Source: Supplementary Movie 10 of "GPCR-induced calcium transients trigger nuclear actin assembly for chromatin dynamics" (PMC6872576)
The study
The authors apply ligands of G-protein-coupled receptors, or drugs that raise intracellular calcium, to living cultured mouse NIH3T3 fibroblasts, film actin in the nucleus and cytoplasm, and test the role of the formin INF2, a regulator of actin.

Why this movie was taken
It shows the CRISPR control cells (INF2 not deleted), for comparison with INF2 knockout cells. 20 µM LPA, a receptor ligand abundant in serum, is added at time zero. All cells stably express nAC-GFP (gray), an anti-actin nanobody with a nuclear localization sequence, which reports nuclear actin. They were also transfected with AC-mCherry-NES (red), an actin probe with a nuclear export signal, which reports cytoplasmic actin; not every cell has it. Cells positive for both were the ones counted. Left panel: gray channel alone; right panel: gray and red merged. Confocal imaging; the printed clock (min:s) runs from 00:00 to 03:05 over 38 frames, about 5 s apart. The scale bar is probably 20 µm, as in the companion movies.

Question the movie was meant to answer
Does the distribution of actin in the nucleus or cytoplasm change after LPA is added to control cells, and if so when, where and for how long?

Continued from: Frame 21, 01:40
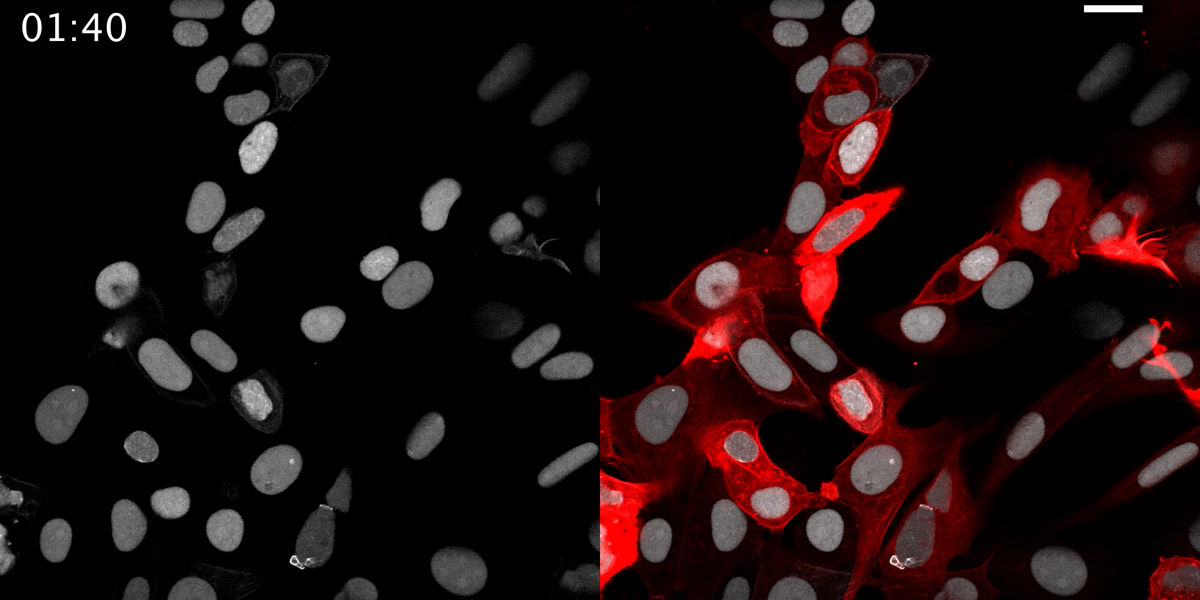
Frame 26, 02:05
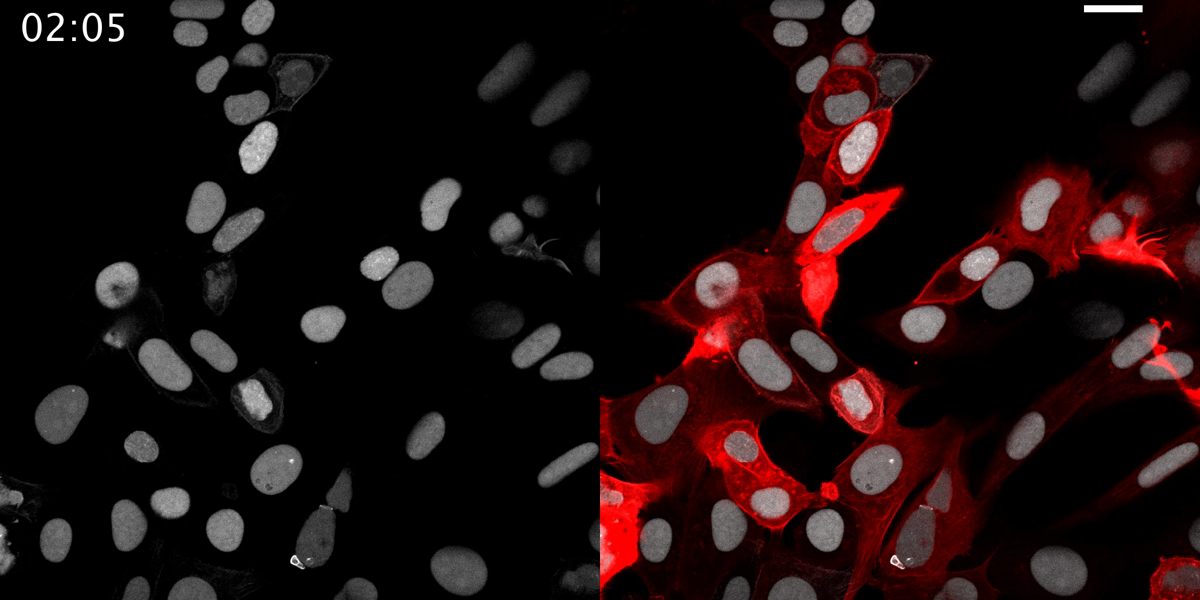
The actin response in the clearest responder is now ending. The small nucleus of the bright AC-mCherry-NES pair loses its remaining nAC-GFP arc gradually, and by 02:05 it is almost even, with only slight grain, while its interior has regained most of its starting brightness. Dim nuclei at right look alike at 01:40 and 02:05, so this is probably real disassembly rather than a focus shift. The filaments at this envelope therefore lasted roughly 100 s. Probably calcium has fallen and the formin has switched off, so depolymerisation returns actin to the soluble pool.

In the dim elongated nucleus the interior strands have gone, the polar bar has faded to little over half its peak, and the inner knot has shrunk to a dot. Its diffuse signal has nearly recovered. Only the small outlined loop at the tip stays at full brightness. The small mid-field nucleus still holds bright grains, so recovery is not synchronous.

The cytoplasm has recovered too: the cortex of the elongated mid-field cell is again about 1.17 times brighter than its interior, close to its state before LPA, and puncta are distinct again in the bright pair. The fall and return of the cortex match a transient actin reset.

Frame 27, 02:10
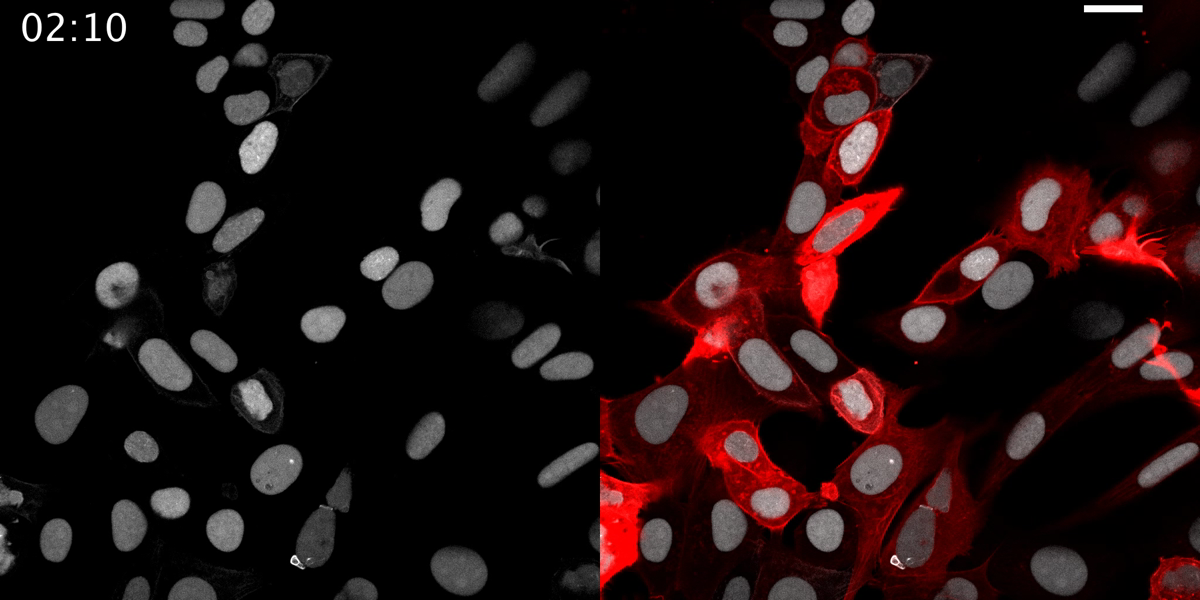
The actin system is settling back toward its unstimulated state, with little change over these 5 s. The small nucleus of the bright AC-mCherry-NES pair stays nearly even in nAC-GFP, with only slight grain and no returning rim. With focus steady between the two frames, this supports real filament disassembly, and so far there is no second wave of assembly. Probably the LPA-triggered calcium signal is over in this cell, leaving INF2 inactive, though neither was measured.

The dim elongated nucleus keeps a weakened bar and the bright outlined loop at its tip. The small mid-field nucleus still holds bright grains, so any remaining assemblies there are being lost slowly or renewed.

AC-mCherry-NES is again concentrated at cell edges, fibres and puncta. In the compact rounded cell the cortex stands out once more from the cytoplasm around the nucleus, which had brightened earlier in the response, so its cytoplasmic actin is also returning to the cortex.

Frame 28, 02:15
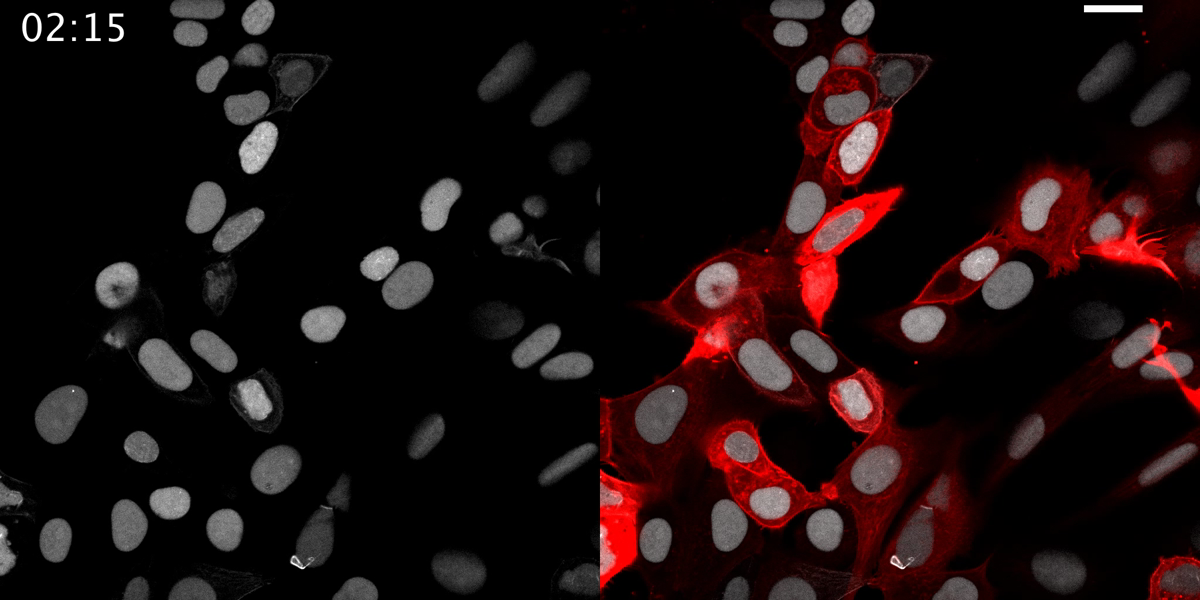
The nuclear actin system stays near its recovered state, and no second wave of assembly can be established over these 5 s. The small nucleus of the bright AC-mCherry-NES pair remains mostly even in nAC-GFP. Its edge is faintly brighter in places, but this is far weaker than the earlier rim and within what a new optical section could show.

Focus has probably risen again, but only in the lower part of the field. Nuclei there dim together, fibres fade in the cell whose large nucleus holds a bright spot, and that spot disappears while one in the large nucleus at far left sharpens. None of these is safe evidence of actin gain or loss.

The dim elongated nucleus fades with them, yet its weakened bar and terminal loop stay bright, and the loop looks more open. They therefore probably extend above the nuclear midplane, which does not decide whether they lie inside the nucleus. In the upper field, where focus is steady, AC-mCherry-NES keeps a clear cortex in the elongated mid-field cell and sharp edges in its broad neighbour, so cytoplasmic recovery is holding.

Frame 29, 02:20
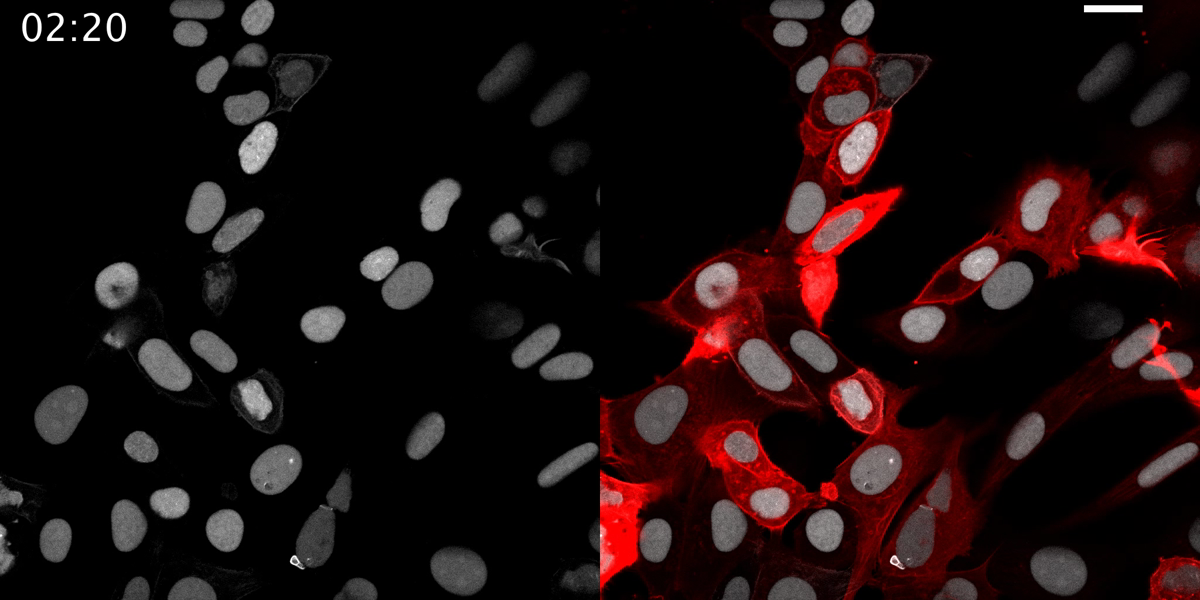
The nuclear actin system remains recovered, with no second wave of assembly. The small nucleus of the bright AC-mCherry-NES pair is still nearly even in nAC-GFP, with slight grain and no rim, now in two different optical sections. That supports true filament disassembly there rather than a rim hidden out of plane.

In the lower field, focus has moved back toward the substrate: fibres return in the cell whose large nucleus holds a bright spot, that spot reappears and the spot in the large far-left nucleus fades. These spots probably sit at fixed heights and persist, rather than forming and dissolving every 5 s.

The dim elongated nucleus brightens again while its bar and terminal loop barely change in brightness, although less of the loop is in view. The bar's slow decline therefore continues through these focus shifts and is probably real loss of actin. The small mid-field nucleus keeps its grains. AC-mCherry-NES keeps the recovered pattern of bright cortex, fibres and puncta, without a second cytoplasmic shift.

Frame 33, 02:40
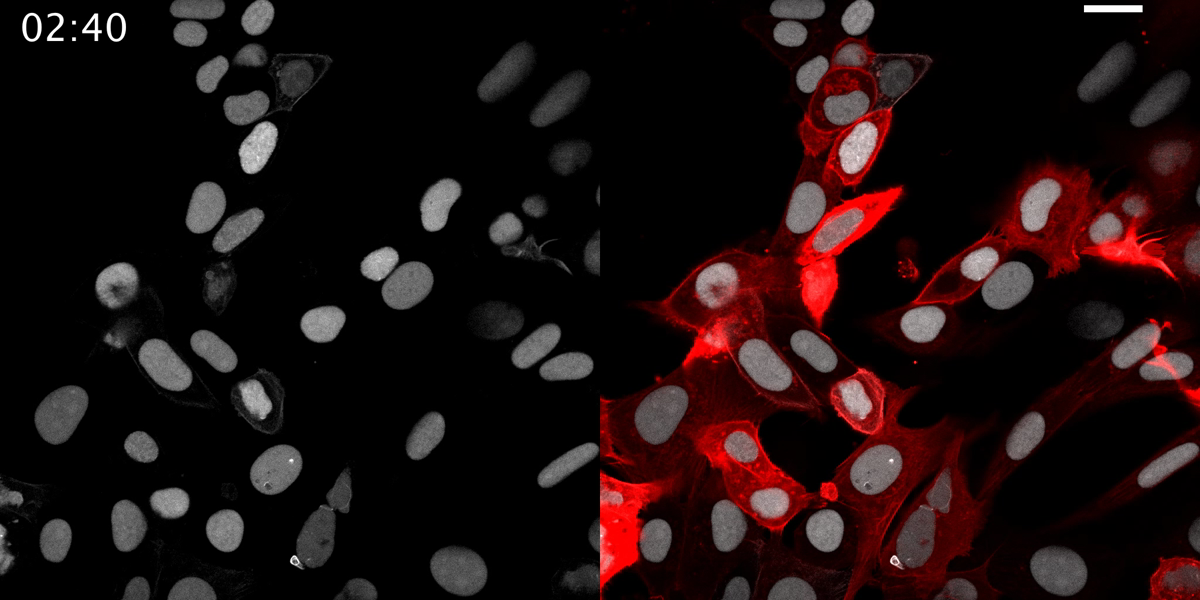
The nuclear actin system stays in its recovered state, and no second wave of assembly appears over these 20 s. The small nucleus of the bright AC-mCherry-NES pair remains nearly even in nAC-GFP through every section, so its envelope-associated filaments have now been absent for over 30 s. With LPA presumably still in the medium, this fits a transient signal rather than continuous drive: probably calcium fell or the receptors desensitised, leaving INF2 inactive, though none of this was measured.

The small mid-field nucleus begins to look slightly smoother, though grains remain. The bar beside the dim elongated nucleus is fainter and more broken by 02:40, continuing its steady decline, while the terminal outline stays bright. Slow disassembly of the bar is more likely than the slight change in focus to explain this.

AC-mCherry-NES keeps the cortex, fibres and puncta it has regained, so the cytoplasm does not enter a second reset either. The labelled cluster emerging in the cell-free gap is probably a floating cell fragment, not a protrusion.

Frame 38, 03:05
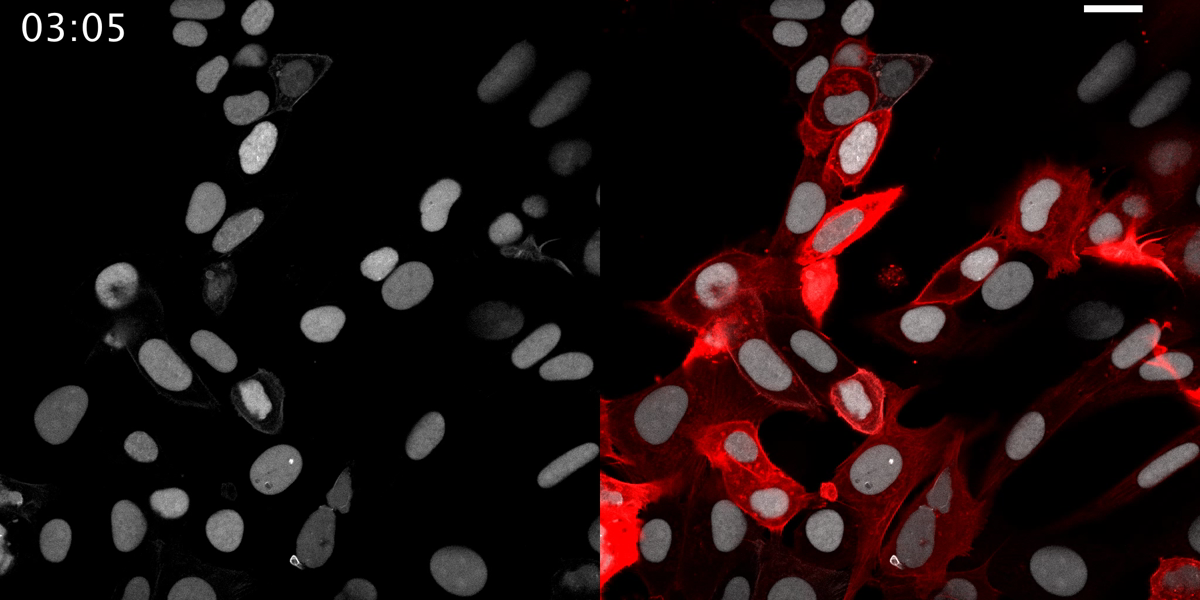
The actin system ends the recording close to rest: no second assembly wave appears over these 25 s. The small nucleus of the bright AC-mCherry-NES pair stays nearly even in nAC-GFP, so its rim has not returned in the minute since it was lost. This nucleus therefore made one transient, starting 15–20 s after LPA and over by about 02:05, as expected if calcium activates a formin briefly and then falls. Whether that formin is INF2 needs the knockout comparison. The small mid-field nucleus is smoother than before but still slightly grainier than at LPA addition, so its recovery is slower.

The bar at the dim elongated nucleus has faded almost to its starting level, so it too was transient, only slower to disassemble. The terminal outline has begun to dim but is still bright, making it the longest-lived structure of the response.

AC-mCherry-NES ends with a cortex as distinct as before LPA in the elongated mid-field cell, confirming that the cytoplasmic shift was also reversible. The labelled cluster in the gap drifts with no visible attachment, supporting a floating fragment.

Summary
In fibroblasts, nuclear actin is mostly soluble or in small assemblies, and cytoplasmic actin builds cortex and stress fibres. From other work, calcium activates INF2, which builds filaments on the ER as the cortex disassembles [PMC5140269]; in NIH3T3 cells INF2 also sits at the inner nuclear membrane [PMC11549082]. Neither calcium nor INF2 activity is measured here.

At 00:00–00:10 nAC-GFP was nearly even in most nuclei. From 00:15–00:20 about a dozen nuclei gained rims, streaks, strands or grains. The small nucleus of the bright AC-mCherry-NES pair formed a broken rim around a darker interior. The dim elongated nucleus gained a strand meshwork, a polar bar and a terminal loop, while its diffuse signal fell by about a fifth and later recovered, as expected if soluble actin and probe moved onto filaments.

In the same period AC-mCherry-NES shifted from cortex and puncta to a mesh through the cytoplasm. Both compartments began to reverse from about 01:10, and most of the response was over by 02:05, with no second wave.

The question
Yes. After LPA, actin redistributes transiently in both compartments of many control cells. In the nucleus it begins at 15–20 s, peaks at roughly 00:30–01:00 and is largely gone by 02:05; a few grains, the bar and the loop last longer. Many nuclei change little.

In the cytoplasm, the elongated mid-field cell shows the change best: its cortex-to-interior ratio falls from 1.19 to 1.00 by 00:30 and is back to 1.17 by 02:05. The rounded cell and the bright pair change similarly. The ratio hardly follows later focus shifts, so this is not only optical. The actin spreads through the cytoplasm rather than forming one thin perinuclear ring.

This movie has no unstimulated control, so it cannot by itself establish dependence on LPA or INF2. In the companion movie of INF2-knockout cells given LPA, no clear nuclear strands or rims appeared and AC-mCherry-NES changed little, which supports a role for INF2, from single fields.

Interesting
1. Touching cells respond differently: one nucleus of the bright pair forms a strong rim while its partner becomes only weakly speckled. Calcium signals, INF2 level or cell-cycle stage may differ. I am confident of the difference, not of its cause. Imaging calcium with nAC-GFP, then staining for INF2 and cell-cycle markers, would test this.

2. Structures in one nucleus have different lifetimes. In the dim elongated nucleus the strands go by 02:05 and the bar fades to near its starting level by 03:05, but the tip loop, a faint outline at 00:00, brightens until about 02:10 and is still bright at 03:05. It could be stable actin, an envelope fold or bleb, or probe outside the nucleus. I am sure of the order, unsure what the loop is. Z-stacks with lamin and phalloidin, plus latrunculin, could distinguish these.

3. The two compartments need not recover together: the mid-field cell regains its cortex by 02:05 while its nucleus stays grainy beyond 02:30. Nuclear filaments may be disassembled more slowly, or nuclear calcium may fall later. I am moderately confident, from one cell. Nuclear and cytoplasmic calcium sensors imaged with both actin probes would test it.

